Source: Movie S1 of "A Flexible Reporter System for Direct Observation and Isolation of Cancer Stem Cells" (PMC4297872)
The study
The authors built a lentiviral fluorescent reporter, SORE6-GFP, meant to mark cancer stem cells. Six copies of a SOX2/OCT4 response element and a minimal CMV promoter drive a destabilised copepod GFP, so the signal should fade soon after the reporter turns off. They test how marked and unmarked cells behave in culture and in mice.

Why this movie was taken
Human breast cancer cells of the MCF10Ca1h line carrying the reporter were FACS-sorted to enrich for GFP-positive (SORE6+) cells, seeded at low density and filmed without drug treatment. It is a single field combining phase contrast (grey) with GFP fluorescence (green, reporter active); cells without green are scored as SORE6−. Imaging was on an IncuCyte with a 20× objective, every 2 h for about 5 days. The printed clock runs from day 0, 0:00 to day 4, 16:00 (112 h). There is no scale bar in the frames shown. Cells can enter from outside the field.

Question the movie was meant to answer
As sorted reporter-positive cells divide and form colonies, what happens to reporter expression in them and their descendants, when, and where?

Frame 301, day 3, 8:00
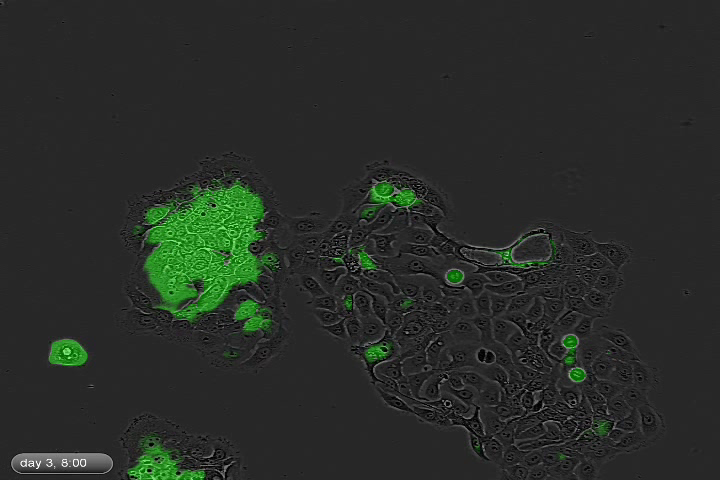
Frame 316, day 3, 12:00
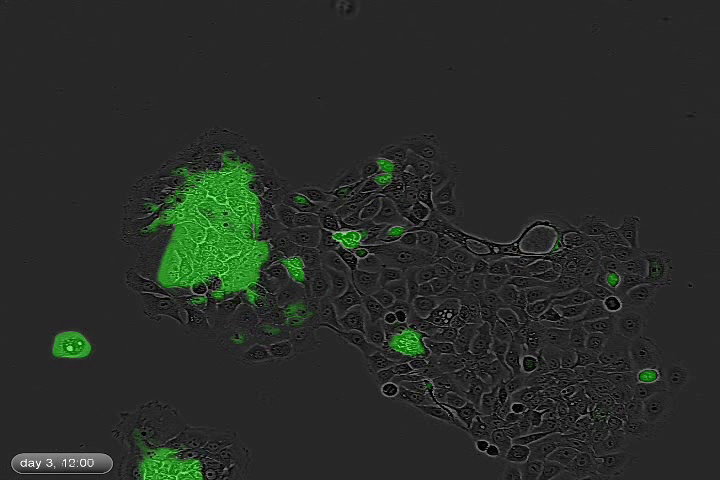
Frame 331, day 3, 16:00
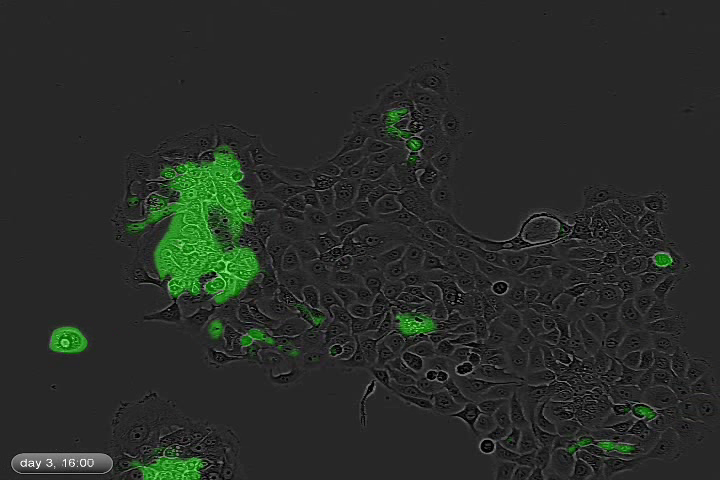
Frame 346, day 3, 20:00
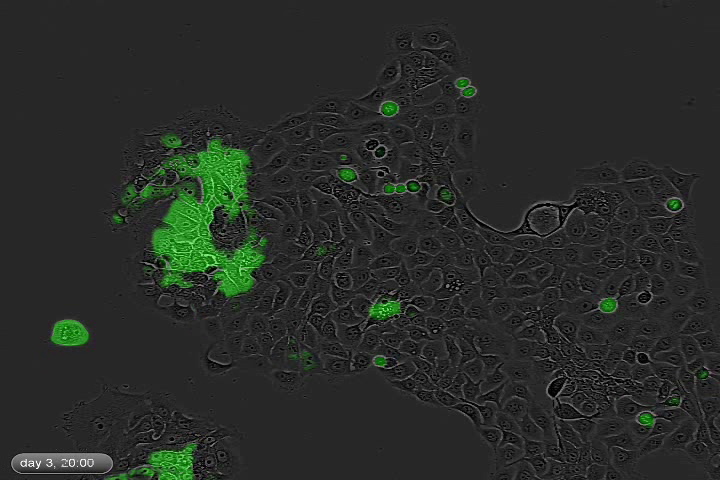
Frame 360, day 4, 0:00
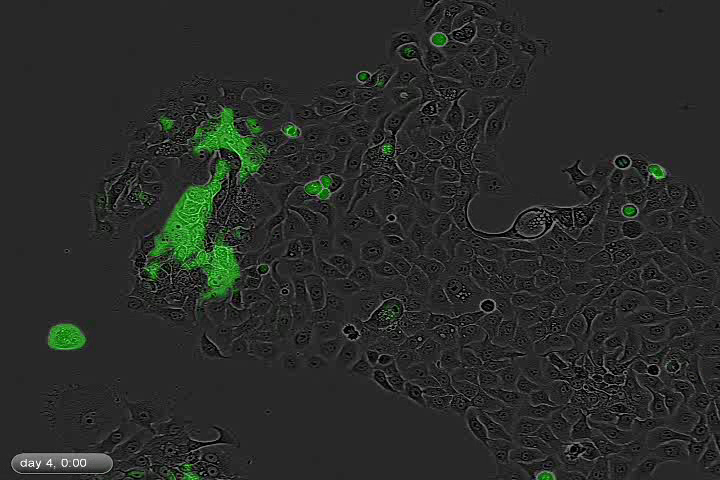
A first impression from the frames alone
GFP flashes in rounding cells of an apparently negative sheet. Frames: lit spheres and pairs appear at 80, 86, 92 and 96 h in territory that was mostly dark one frame earlier, and are mostly gone 2 h later. Other rounded pairs, equally thick, stay dark. Inference: the sheet probably contains two populations, weak positives hidden below the display threshold when flat and cells that are truly off, so scoring flat cells as SORE6− overcounts loss. A rise in reporter activity before mitosis is a biological alternative; SOX2/OCT4 activity and destabilised GFP could both vary through the cycle.

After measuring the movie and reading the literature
Dividing cells reveal reporter hidden in "negative" sheet
In one sheet that looks almost free of the stem-cell reporter, 60 of 144 rounded or just-divided cells glowed green against about 3% of flat cells, probably because rounding concentrates weak fluorescence that the display cuts off, although the flat cells' weak signal could not be measured.

The movie follows reporter-positive breast cancer cells giving rise to reporter-negative offspring. The first reader noticed green flashes in rounding cells of a sheet that looks negative. The flashes are real. Their cause cannot be tested directly here, because the display is clipped at both ends and there is no raw GFP, volume marker or unlabelled control.

Using one frame per clock step, a detector that sees only the phase image found 144 round or just-divided cells at 80-104 h. Sixty were green and 73 were essentially zero, while about 3% of flat cells were green. The lit share was 18/30 at 92-96 h and 25/76 later. Thumbnails show metaphase plates and daughter pairs in both lit and dark cells. Two hours before or after, green near lit rounds was no commoner than at random points, whereas lit flat cells usually persisted.

The likeliest reason is that a dividing cell packs its contents into about a third of its spread area (estimate), lifting weak GFP over the cut-off; division and respreading hide it again. Green in lit round cells is denser than in lit flat cells, but its visible total is similar. The paper's flow cytometry, which ignores cell shape, shows most descendants of sorted cells to be weakly positive after one passage (Fig. 2A).

Several measurements pull the other way. Three-fold packing looks too small for a wide GFP distribution (my estimate). Visible total green is not lower in round cells, as hidden weak cells might predict. Lit rounds become commoner near lit flat cells, 20/71, 34/65 and 6/8, and dark rounds have slightly fewer lit neighbours, though not significantly. Only 20 of 54 lit rounds were isolated by more than 30 px on both sides. Some may have had visible parents, and a true rise before division is possible.

Both other movies show denser green in round cells. But in dark areas of the untreated one only 8/129 rounds lit up. So rounding does not make every cell green, and the claim stays with this one sheet.

The passages and legends read do not mention the flashes; the weak population is plotted but not linked to the movie. The nearest paper opened describes rising average intensity as H2B-labelled nuclei shrink at mitosis. The principle is ordinary. What remains is a caution: scoring this sheet as negative from the overlay probably overstates how completely the reporter was lost. Raw images with a constitutive marker, as in a later SORE6 study, would settle it.

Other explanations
1. Real rise of SOX2/OCT4 reporter activity or GFP in G2/M. FOR: geometry alone looks too small; summed visible green in round cells is not lower than in lit flat cells. AGAINST: no excess over random of lit flat cells one step before (27% against 24%); gone 2 h later. But a rise below the cut-off would be invisible. About 20% as main cause; as a contributor not excluded.
2. Visibly lit cells that moved and rounded. FOR: 20/71, 34/65, 6/8 lit as lit neighbours rise; 19/58 lit rounds had a lit patch within 20 px before. AGAINST: dark rounds 17/77, p=0.18; 20/54 isolated by over 30 px on both sides. Explains a minority; about 6% as main cause.
3. Optical artefact of any round cell (lensing, phase bleed-through, autofluorescence). AGAINST: 73/144 rounds are at or below 1 and 121/129 are dark in Movie S3's dark areas. About 2%.
4. Dying autofluorescent cells. AGAINST: metaphase plates and paired daughters among lit cells. About 1%; may fit single items.
5. Repeated or compressed frames. AGAINST: one frame per clock step. Under 1%.
6. Local background subtraction by the instrument, favouring compact objects. Untested; would add to the main explanation.

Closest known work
Nearest: PMC3180452 (opened). In H2B-GFP HeLa cells area falls and average intensity rises at mitotic entry. Same distinction between average and total; there it is chromatin condensation, with no hidden-positive call. Left as new: only the application, that a SORE6 sheet scored negative by overlay contains 60/144 rounds with visible GFP.
PMC4297872 (source, opened): same cells, Fig. 2A graded GFP; flashes not mentioned in passages read.
PMC8674234 (opened): SORE6-GFP with a constitutive tdTomato volume marker, the control missing here; passages read do not discuss mitotic rounding.
PMC6759502 (opened): SOX2/OCT4 quantified as area x mean with daughters summed; the right remedy, different question.
PMC8699393 and PMC2915961, opened: dividing mother signal among daughters, and tracking dim reporters; neither shows this.
Nine searches returned no paper on mitotic unmasking of SORE6; they cover titles and abstracts only. That rounded cells look brighter in widefield is established knowledge.

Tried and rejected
Sub-threshold green in flat cells: not present in the overlay. Summed green through rounding: both ends clipped; the population comparison (10,263 against 8,113, p=0.65) is inconclusive. Dim-frame explanation for 84 h: lit flat objects were 11, not fewer, and the detector missed lit rounds. Lit rounds being larger: median detected radius 5 px in both. Daughter asymmetry: listed pairs include unrelated neighbours (98 h 0/88, 100 h 94/5); unusable. Lineage tracking of flat parents: not achieved at 2 h steps. Movie S3 by tile area gave 26/221 lit, a weaker contrast than the neighbour count of 8/129.

